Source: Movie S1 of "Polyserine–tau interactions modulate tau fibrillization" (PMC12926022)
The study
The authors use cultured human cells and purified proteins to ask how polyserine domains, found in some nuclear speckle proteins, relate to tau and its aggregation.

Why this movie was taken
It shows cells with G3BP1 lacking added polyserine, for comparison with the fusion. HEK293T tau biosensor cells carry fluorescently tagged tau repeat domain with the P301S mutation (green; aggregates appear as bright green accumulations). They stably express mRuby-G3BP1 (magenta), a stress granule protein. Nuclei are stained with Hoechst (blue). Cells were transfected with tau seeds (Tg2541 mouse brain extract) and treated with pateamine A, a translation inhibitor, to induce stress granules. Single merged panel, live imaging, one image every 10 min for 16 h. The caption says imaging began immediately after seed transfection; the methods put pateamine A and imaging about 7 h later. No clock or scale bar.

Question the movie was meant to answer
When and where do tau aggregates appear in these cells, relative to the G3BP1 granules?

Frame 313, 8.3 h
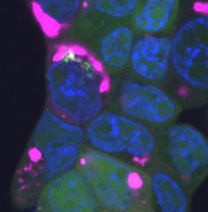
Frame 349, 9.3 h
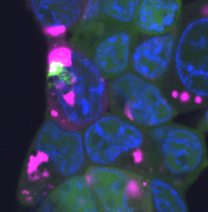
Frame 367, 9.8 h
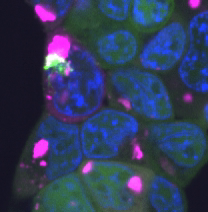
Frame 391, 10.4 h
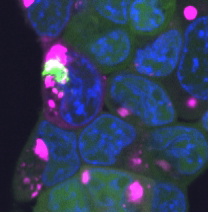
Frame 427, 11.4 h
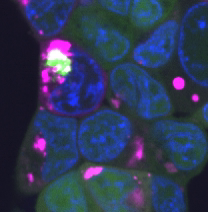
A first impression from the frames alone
One perinuclear aggregate empties the nucleus of soluble tau within about five hours. Seen: diffuse nuclear tau is steady to about 8.2 h although filaments are already visible, falls by more than half by 10.4 h and is nearly gone by 13.0 h, while a neighbour keeps about four-fifths. Aggregate area levels off from about 10.9 h, before the nucleus is fully empty. Inference: a cytoplasmic sink drains a pool that exchanges through nuclear pores, and translation block prevents replacement. Continued loss after the area plateau suggests the deposit densifies, or that tau is also degraded. Loss of soluble nuclear tau could be an early, easily scored sign of conversion.

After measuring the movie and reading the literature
Nucleus loses tau as a cytoplasmic clump grows
In six of six measured cells, one in each of six movies, the tau reporter dissolved in the nucleus fell by roughly two thirds or more while a tau clump grew in the cytoplasm, but whether that tau actually moved into the clump was not tested.

When tau seeds convert a biosensor cell, the obvious event is a bright cytoplasmic aggregate. The first reader noticed that the nucleus of the same cell darkens. That is really there; why it happens is not tested by these movies.

In Movie S1, filaments are clear by frame 265. Nuclear green, corrected for blue crosstalk, then falls from 33 (frame 309) to 20 (399), 11 (489) and 8 (597), while three of three neighbours keep 78-87% from frame 309 to 489. Hoechst in the disc does not follow. The reader's account needs trimming. There are earlier dips (ratio to a neighbour 0.66 at frame 273, back to 0.80), the fall is about 40% by 10.4 h, and a third remains at 13 h. Aggregate area swings twofold after its plateau in one clipped plane, so 'densifies' is unsupported. Fig S2A time stamps fit about 5 min per image, which would halve the stated five hours.

One converting cell was measured in each of five other movies, and all five fall. Ratios to a neighbour go from 0.88 to about 0.3 in S2 and 0.97 to 0.15 in S7, 1.04 to 0.36 in S4 and 0.93 to 0.33 in S6. S8 falls 110 to about 40 without a usable control. S3 and S5 were not opened. S4 and S6 are not described as PatA-treated, so in those two cells translation block is not needed, which removes part of the reader's mechanism.

Some readings weaken the case. S7's control falls by a third, S2 is not monotonic, and mRuby falls in the same S2 nucleus. Hoechst falls in S4 and S6, though also in their controls. In S8 a second nucleus touching the aggregate stays green, and may belong to another cell. Cells were chosen because they convert.

The likeliest account is ordinary: cytoplasmic fibrils recruit soluble reporter and the nuclear pool follows. This is inference. Total tau and cytoplasmic tau could not be measured, so degradation remains a rival.

The source passages read do not mention the loss, although its stills show it; Fig S3 was not viewed. The nearest paper opened uses such biosensor cells and infers nuclear entry of monomer. Depletion of a free nuclear pool by aggregates is published for TDP-43. What is new is a time course in six cells, of modest interest because the reporter is an overexpressed tau fragment.

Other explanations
1. Bleaching, focus or bleed-through: about 3%. It contributes to slow decline in controls (S1, S7), but converting nuclei fall much further in the same frames.
2. Degradation or lowered synthesis of soluble tau in converting cells: about 12% as main cause. Untested; total tau cannot be integrated from clipped single planes.
3. Leakage or general decline of a sick cell: about 3%. Cells keep their shape to the end, but the S2 mRuby fall and the S1 rim fall mean mRuby does not exclude it.
4. FRET or self-quenching: about 2%. It would change the aggregate, and does not readily explain dimming in the aggregate-free nucleus.

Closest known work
Nearest: PMC12934672 (opened, passages; preprint): same kind of biosensor cells; cytoplasmic aggregates precede nuclear ones by secondary seeding, and the authors infer that monomeric tau can enter the nucleus. The passages read do not report loss of the diffuse nuclear pool. What is left as new is only the time course of that loss in six cells.
PMC9934293 (opened, passages; 2023 predecessor): live imaging of the same aggregation, some with PatA; no nuclear depletion measurement found in passages read.
PMC10023653 (opened, passages): aggregation-prone TDP-43 sequesters and depletes free nuclear TDP-43. Same principle, different protein.
PMC3011017 (opened, passages): polyglutamine inclusions are stable beside a mobile soluble pool; sequestration discussed.
PMC5818177 and PMC11910105 (opened, passages): seeded tau aggregation; no nuclear-pool kinetics found.
PMC8368079 (not opened, abstract only): growth of huntingtin inclusions depends on soluble concentration in yeast.

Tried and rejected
Automatic watershed of nuclei split and merged nuclei; replaced by hand-placed discs shown on overlays. The cytoplasmic mask caught neighbouring cells and was discarded. Mass balance was not attempted: clipped core, one plane. Aggregate intensity was not used beyond onset because it swings about twofold. The S8 control exceeded the mask limit. S6 controls at frames 581 and 655 missed the nucleus, and the S6 disc at 945 may lie on an adjacent nucleus; without it the S6 ratio reaches 0.38 at frame 799. A small late green spot over the nucleus in S1 and S7 was seen but its depth was not checked, so no claim is made.

